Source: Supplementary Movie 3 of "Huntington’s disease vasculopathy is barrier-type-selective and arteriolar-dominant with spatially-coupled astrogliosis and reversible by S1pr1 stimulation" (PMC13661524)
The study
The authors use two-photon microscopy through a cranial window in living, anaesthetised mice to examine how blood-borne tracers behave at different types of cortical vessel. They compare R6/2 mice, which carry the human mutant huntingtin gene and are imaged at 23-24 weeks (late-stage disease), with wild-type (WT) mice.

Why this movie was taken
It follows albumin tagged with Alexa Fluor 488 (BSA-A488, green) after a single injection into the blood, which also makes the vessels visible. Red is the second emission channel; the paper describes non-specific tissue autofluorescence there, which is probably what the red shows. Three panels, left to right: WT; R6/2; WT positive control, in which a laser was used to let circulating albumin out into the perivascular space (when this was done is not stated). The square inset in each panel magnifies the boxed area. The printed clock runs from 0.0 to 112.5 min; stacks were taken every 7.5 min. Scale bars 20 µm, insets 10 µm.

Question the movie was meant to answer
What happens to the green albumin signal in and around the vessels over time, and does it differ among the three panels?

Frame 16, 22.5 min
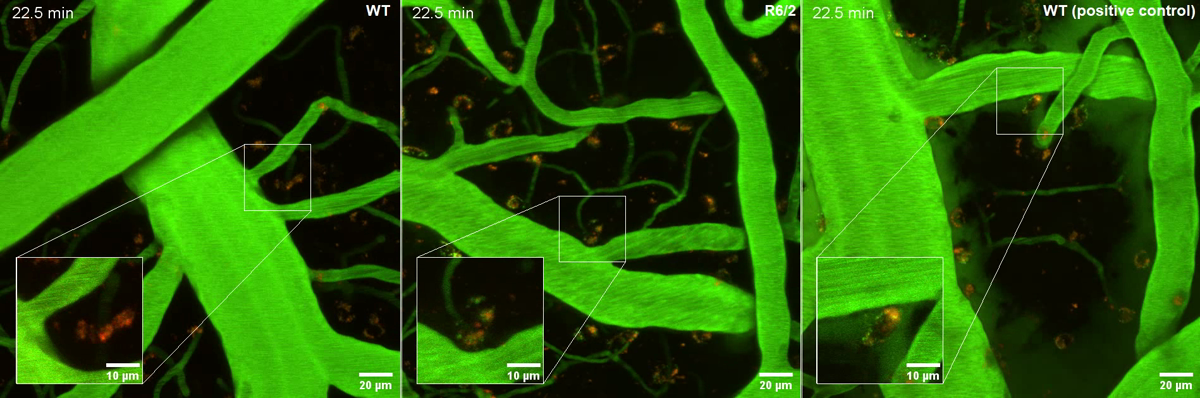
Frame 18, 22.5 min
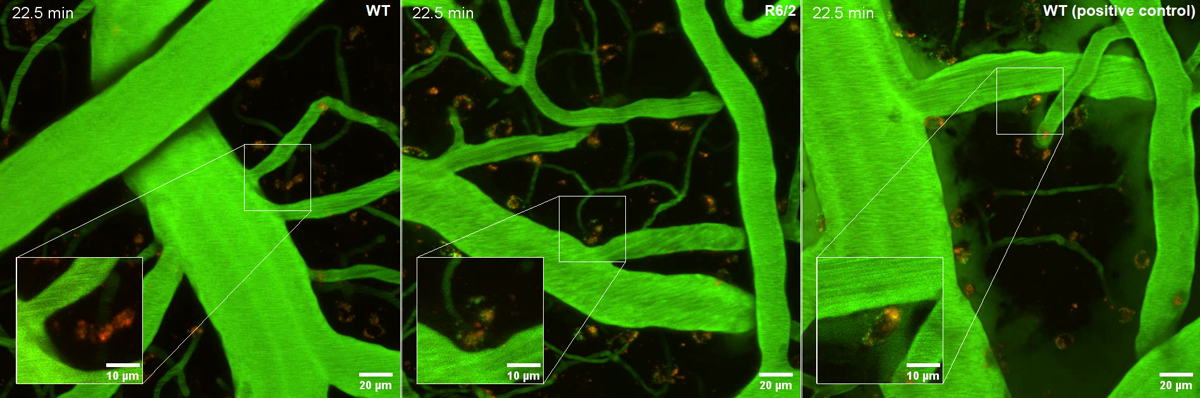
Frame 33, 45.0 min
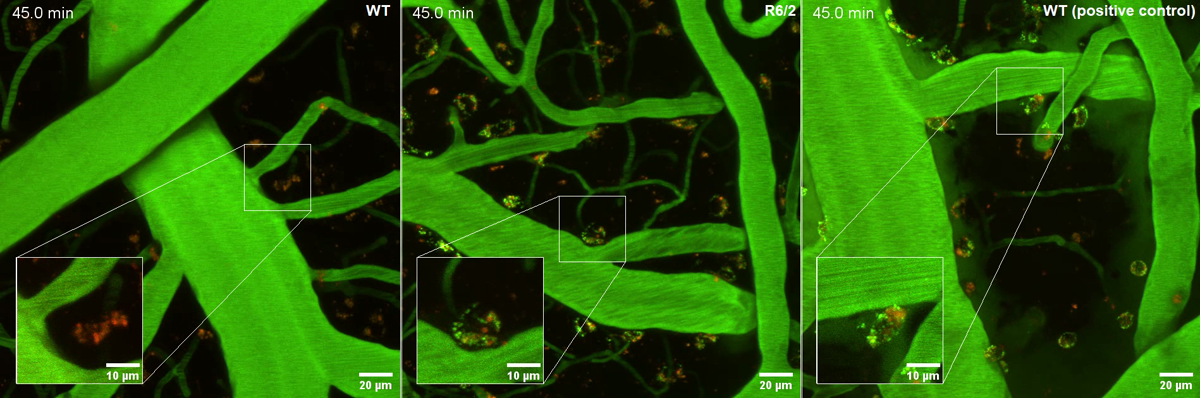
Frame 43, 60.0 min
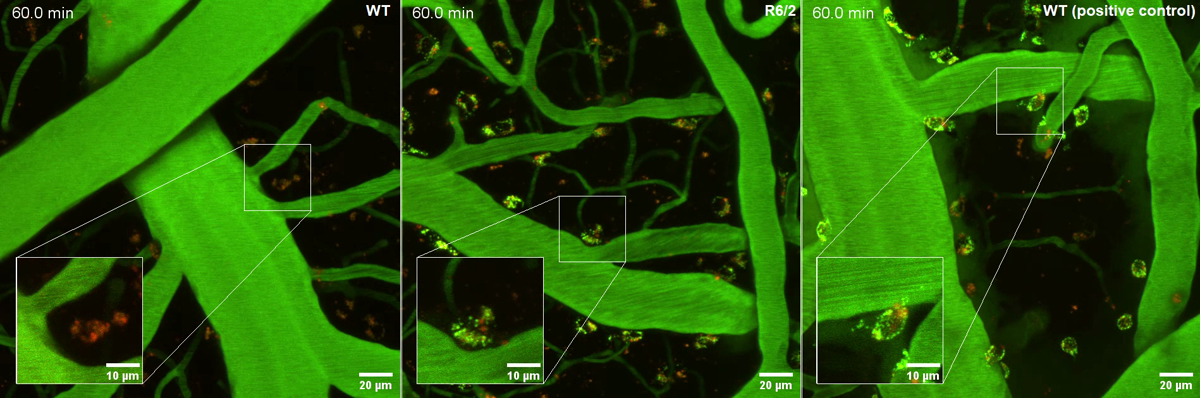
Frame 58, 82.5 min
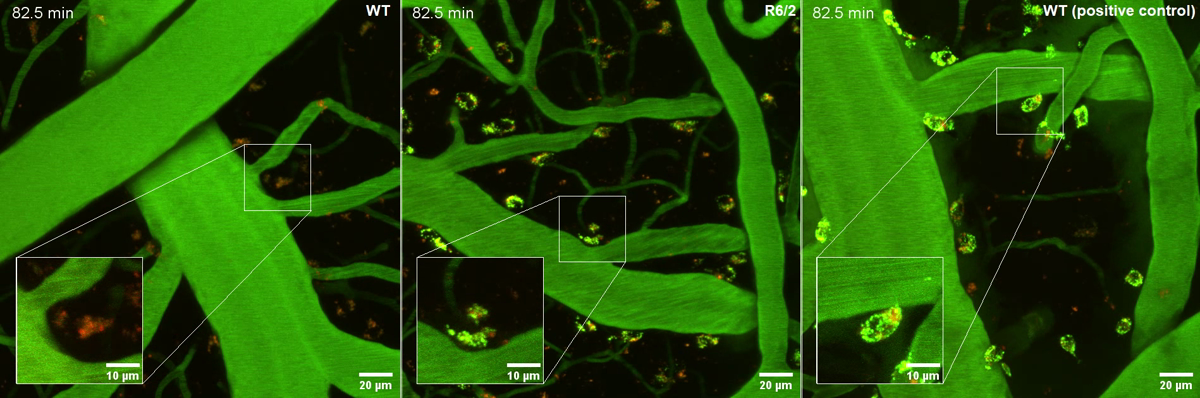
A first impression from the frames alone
R6/2 perivascular cells concentrate blood albumin with no visible pool outside the vessels. Seen: BSA-A488 puncta appear in many R6/2 perivascular cells. They are distinct by 45 min and clumped by 82.5 min, while the tissue stays dark and the vessel walls stay sharp. Control cells load over a similar period but sit in an obvious albumin band. Inference: trace escape may be captured as fast as it occurs, so a bulk-leak readout would score this barrier as intact and the cells act as a more sensitive integrating sensor. Greater endocytosis by the cells, with normal leakage, would look the same.

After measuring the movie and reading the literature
Cells beside vessels take up leaked albumin
In one Huntington's-model mouse, 24 cell-sized spots beside brain vessels filled with albumin from the blood, as the authors already report, and brightening the movie suggests that a faint, short-lived haze came first, so 'no pool outside the vessels' is true only at normal display brightness.

Untested first: nothing here separates leak route, uptake capacity or clearance by the cells. That needs macrophage depletion, matched albumin exposure and several mice. Each panel is one field.

In the R6/2 field, 24 cell-sized objects beside vessels fill with green albumin, against 11 in the laser control and 5 in wild-type. With a fixed starting set of red spots, 13 of 32, 9 of 15 and 2 of 17 load, so loading is far from universal. Clumping by 82.5 min is visible by eye; my attempt to count it failed.

The claim that no pool is seen outside the vessels holds only at normal brightness. In R6/2 tissue free of cells and capillaries, green rises by 2 levels to 30 min in 89% of blocks, then falls by 1.4, while the blood only dims. Focus is stable in this panel. Local haze peaks before the cell starts filling in 20 of 23 objects, with two ties and one exception; the laser control gives 7 of 9 with two ties. I therefore favour a dilute pool that is then scavenged over instant capture. Two results count against a simple version: the haze is no stronger near loaded cells, and cells in more haze do not load more. Whether the cells clear the haze is not shown.

Wild-type is not empty: at least two cells load late. Its late tissue haze looked like leakage, but vessel edges blur over the same period, so I no longer use it as evidence.

The core finding is the authors' own. Text, video legend and Response Figure 6 describe perivascular cells sequestering albumin, and Supplementary Fig. 2c shows filled cells in dark tissue. The group's 2019 paper identified such cells as macrophages with the same tracer, and scavenging by perivascular Mato cells is long known. Reading the cells as an integrating sensor is reasonable but untested; the same study already reports 3.8-fold greater sub-pial fluorescein leakage in R6/2, and an earlier study saw diffuse albumin in R6/2 sections, so not every bulk readout calls this barrier intact.

One point stays open. R6/2 objects gain as much as laser-control objects, somewhat sooner, under about a fifth of the haze. Higher uptake capacity or hand-over from the vessel wall is therefore not excluded, despite the response letter's exposure-only statement. Unknown laser timing keeps this at low probability.

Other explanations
1) Higher uptake per R6/2 cell, about 20% as a contributor. For: similar gain to PC (68.5 v 68) and 15 min sooner, under about one fifth (peak) to one seventh (time-averaged 1.05 v 7.20) of the haze. Against: laser timing unknown; red-seeded fraction loaded is lower in R6/2 (13/32) than PC (9/15); within R6/2 gain does not follow haze; the WT comparison fails because WT focus drifts.
2) Direct hand-over from vessel wall to abutting cell, about 25%, compatible with scavenging. For: no local haze-gain relation; vessel-wall puncta and filled cells appear together in Supplementary Fig. 2c. 22 of 24 R6/2 objects reach within 8 px of a thresholded vessel, but no random-position baseline was run, so this is weak. Against: haze precedes loading.
3) R6/2 haze is optical/display artefact, about 40%. For: tiny, compressed. Against: opposite direction to lumen dimming, stable edge sharpness, absent in WT to 30 min.
4) Autofluorescence alone, <5% for the bright cells. Against: green more than doubles relative to red. For: WT spots' ratio also doubled, so the ratio by itself is not specific.
5) Endothelial vesicles mistaken for cells, <5%: bright objects are cell-sized, often ring-shaped and off the wall.

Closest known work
Nearest, opened: PMC6877292 (images). Same tracer, method and group: macrophages sequester blood albumin in Apom-/- mice with raised vesicular transport and unaltered junction ultrastructure. Differs: other mouse model; no haze timing in the part read.
PMC13661524 (opened): this movie and the same uptake claim; no haze or kinetics found.
PMC5423774 (opened): reviews autofluorescent perivascular (Mato/FGP) cells as scavengers; cites Mato 1996 and He 2016, which I did not open.
PMC5259798 (opened): FITC-albumin diffusely in perivascular spaces and parenchyma in R6/2 sections at 6-12 weeks; fixed-time tissue, no live kinetics.
PMC10704128 (search result only): PVM depletion improved the blood-spinal cord barrier in ALS mice.
Left as new: only a faint haze before loading, in one R6/2 field.

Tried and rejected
Distance-profile spot counts mixed in vessel edges. Inset puncta count was contaminated by lumen (881 px already at 0 min). The near-vessel WT haze jump at 82.5 min in a check came from unmasked structures or motion; replaced in a check. Early-haze location near cells: null. Cell gain v local haze: null in R6/2 (-0.29, p=0.17), WT (0.40, p=0.6, n=4) and PC (0.62, p=0.08, n=9). Red/green increment ratio of haze (0.36, 0.27, 0.26) was taken as dye-like at first, but fits are loose in WT and R6/2 (r 0.56, 0.53) and it does not separate dye in tissue from blurred lumen. My earlier use of WT haze as evidence for avid R6/2 cells is withdrawn after the focus test. The haze measure does detect the visible laser band (PC +10.07).

